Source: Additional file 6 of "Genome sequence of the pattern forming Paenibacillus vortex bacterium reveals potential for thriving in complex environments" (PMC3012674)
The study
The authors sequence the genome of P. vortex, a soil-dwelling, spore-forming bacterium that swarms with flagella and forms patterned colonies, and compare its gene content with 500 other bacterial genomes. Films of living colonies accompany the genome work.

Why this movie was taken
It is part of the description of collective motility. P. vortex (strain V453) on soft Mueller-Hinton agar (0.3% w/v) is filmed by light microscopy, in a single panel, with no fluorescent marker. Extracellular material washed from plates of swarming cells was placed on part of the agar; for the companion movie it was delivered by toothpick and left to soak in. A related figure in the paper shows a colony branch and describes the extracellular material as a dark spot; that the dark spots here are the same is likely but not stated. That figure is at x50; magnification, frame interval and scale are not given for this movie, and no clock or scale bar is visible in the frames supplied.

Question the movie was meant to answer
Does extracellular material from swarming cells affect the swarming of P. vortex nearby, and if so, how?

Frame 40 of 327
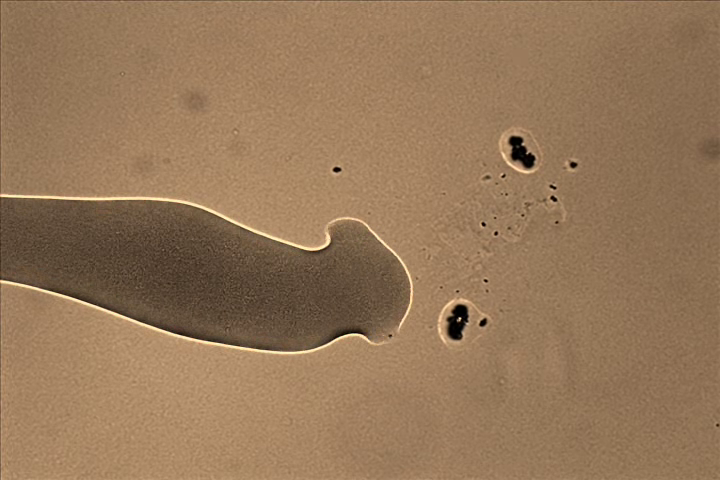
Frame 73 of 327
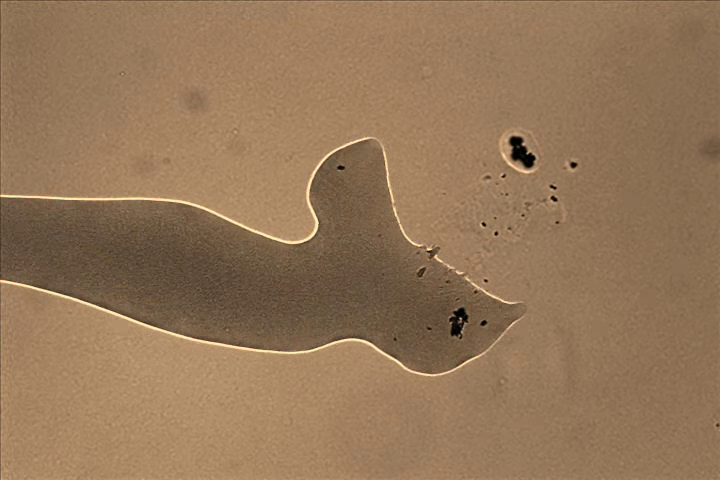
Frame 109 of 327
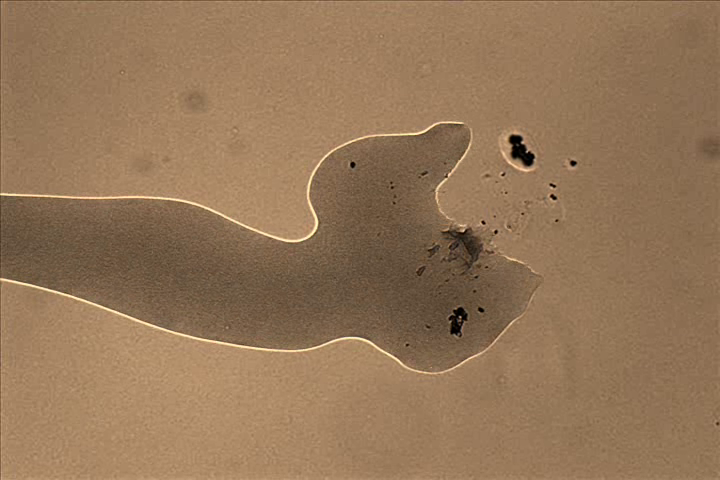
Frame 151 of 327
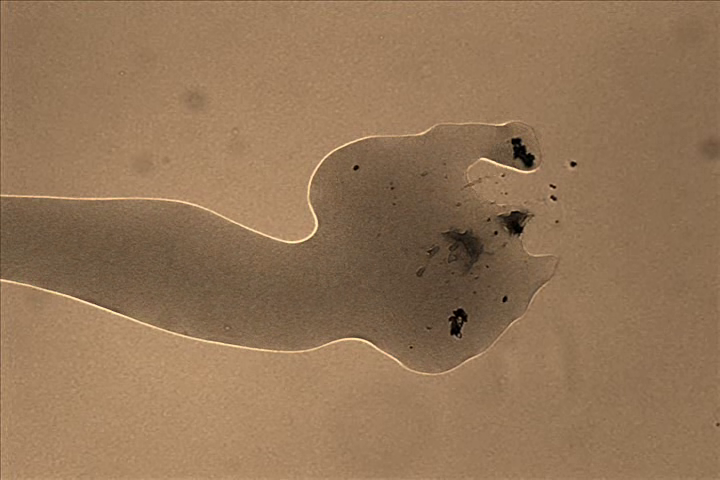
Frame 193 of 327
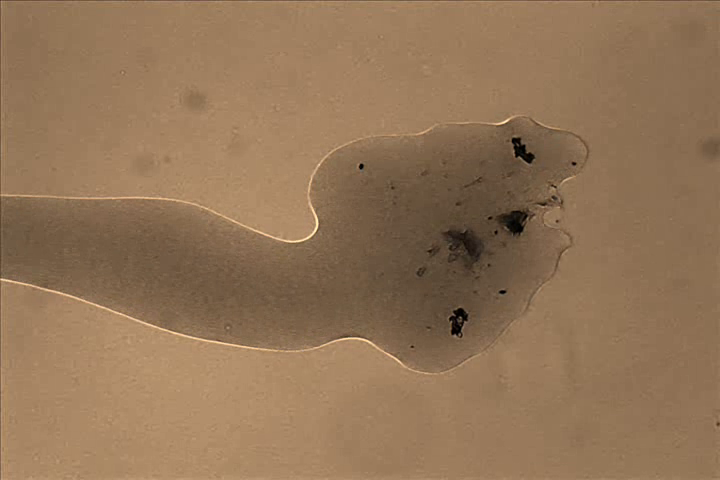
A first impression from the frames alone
Two concave notches in one swarm meet opposite fates: the bay over the deposits heals, the notch over bare agar never does. Seen: the breakout leaves a sharp concave neck on the upper flank by frame 38, and it stays almost fixed to the end. The bay between the arms forms later, closes from its inner end around frames 167-204, and then bulges outward. Known: surface tension tends to fill concave film edges unless the contact line is pinned. Inference: capillarity alone should act on both, so the bay probably closed because its agar was easier to wet or carried residue. This serves as a partial internal control in a movie without a blank deposit. The bay was narrower and nearer the active front, which could also explain the difference.

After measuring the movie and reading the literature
One gap in the swarm fills, another stays
In one film of a bacterial swarm spreading over agar soaked with material from other swarms, the single gap between its two arms fills in while two notches at its neck stay put; but both notches lie inside the treated zone the authors drew, so the contrast does not show that the material closed the gap, and why they differ is untested.

What cannot be tested comes first: these films contain one closing bay and no blank deposit, so no cause can be separated from its place in the picture.

A branch of Paenibacillus vortex, a liquid film packed with swimming cells, runs into agar soaked with washings from other swarms. The first reader saw the bay between two new arms fill while the neck notch stayed. This is true: 1 of 1 bay fills, 26,453 px unfilled at frame 73 and 969 at frame 205, while the notch area gains about 10 px between frames 64 and 241. A second neck notch also stays, 2 of 2. At similar radius, bay edges advance a median of 12-21 px per 18 frames, notch edges none. Drift is about 3 px. Details change: the notch is born at frames 30-32, and first moves about 10 px and rounds; three quarters of the bay fills before the stated window.

The inference fails on its premise that the notch faces untreated agar. Supplementary Fig. S6 is this movie with the extract dotted in red. Fitted by five landmarks, both notches lie inside it, by about 20-34 px. The outline is hand-drawn, and the notches may have had less extract, but they are no untreated control. The dark 'deposits' are toothpick disturbances. Notches also persist in the companion extract movie and on untreated, harder agar.

My account is that edges the front has left behind stay put, and the bay was still front. Outside the bay, of 3,360 treated edge points still for 9 frames, about 1% ever restart. But this test also counts against me: within the bay, points still for 9 frames restart in 69% of cases and for 18 frames in 50%, falling to 15% only after 36. Closeness to a moving edge does not explain it (71% against 0 when matched), nor does closeness to scars, since 0 of 819 stalled points near scars outside the bay restart. So edge history is at best the main cause (about 50%), with extract dose, enclosure by the arms, or wicking into scars, which darken ahead of the rim, adding to it. Pinning itself is not measured.

The source says swarms can split and reunite and pictures both edges without discussing their fates in what I read. The 2008 paper reports dispersal into extract and detergent activity; surface-tension barriers are known in B. subtilis. What remains is one measured contrast, ordinary in kind. Matched notches on extract, blank and scar-only agar would decide it.

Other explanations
1. Extract makes the bay wettable and the notch faces bare agar (first reader). FOR: breakout is within the outline, which the final swarm nearly fills (79-80% covered; 336-401 px of swarm outside it right of x=300); the 2008 paper measured detergent activity in the extract; bay edges restart when equally old edges elsewhere do not, as a higher dose would allow. AGAINST: with Fig. S6 fitted by 5 landmarks (residuals under 1 px), 2 of 2 notches lie inside the outline, apices about 32 px (upper) and 34 px (lower) inside, or 20 and 26 px at the earlier reference points (a check gave 17 and 25). Treated edges also stop. The outline is hand-drawn, possibly fitted to the outcome, and the branch broke out only well inside it, so dose at the notches may be low. About 20%.
2. Toothpick scars wick the film. FOR: scars darken ahead of the rim; stalled bay points within 30 px of a scar restart 0.78-1.00, at 30-60 px 0.12. AGAINST: outside the bay, 0 of 819 stalled points within 30 px of a scar restart; moving bay edges 30-100 px from scars still advance (medians 14 and 8 px); toothpick marks without extract did not cause dispersal, data not shown. About 20% as main cause, likely contributor.
3. Curvature alone. AGAINST: similarly curved edges do opposite things. About 3%. Film supply or enclosure by two arms together with curvature is not excluded.
4. Artefact. Excluded for frames 64-300; about 2%.

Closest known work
Nearest: PMC2268691 (passages read), P. vortex with the same kind of experiment: temporary dispersal into extract, chemotactic or physical left open, detergent activity, dark marks are toothpick disturbances. Left as new: only the measured contrast between bay and notches in one movie.
PMC3012674 (source, passages read): split and reunite; notch not discussed.
PMC4616241 (abstract and introduction passages): B. subtilis; water surface tension holds the edge until breached at one place, weakened tension lets a thin layer flood out. Similar physics; no bay/notch comparison in what I read.
PMC10327653 (passages): review of surfactant and flow models of P. aeruginosa tendrils.
PMC6491038 (passages): capillarity-dominated thin-film model of swarm fronts; no pinned notches in what I read.
PMC4613199 (passages): flow near B. subtilis swarm edges; no pinning in the passages.

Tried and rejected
Intensity threshold missed thin film on the upper arm; watershed used instead, with local errors at scars and halos. Convex-hull deficit did not isolate the bay; replaced by area yet to fill. Raw mask area near the notch varies by SD 56 px of 5,958. The edge-age script failed once and was rerun; it went partly against me, and scar and live-edge matching did not rescue a single cause. The scar trend of a check is confounded, since far points are mainly old notches. Fig. S6 seconds rejected as a clock. Searches found no paper comparing fates of concave swarm edges; they cover titles and abstracts only.

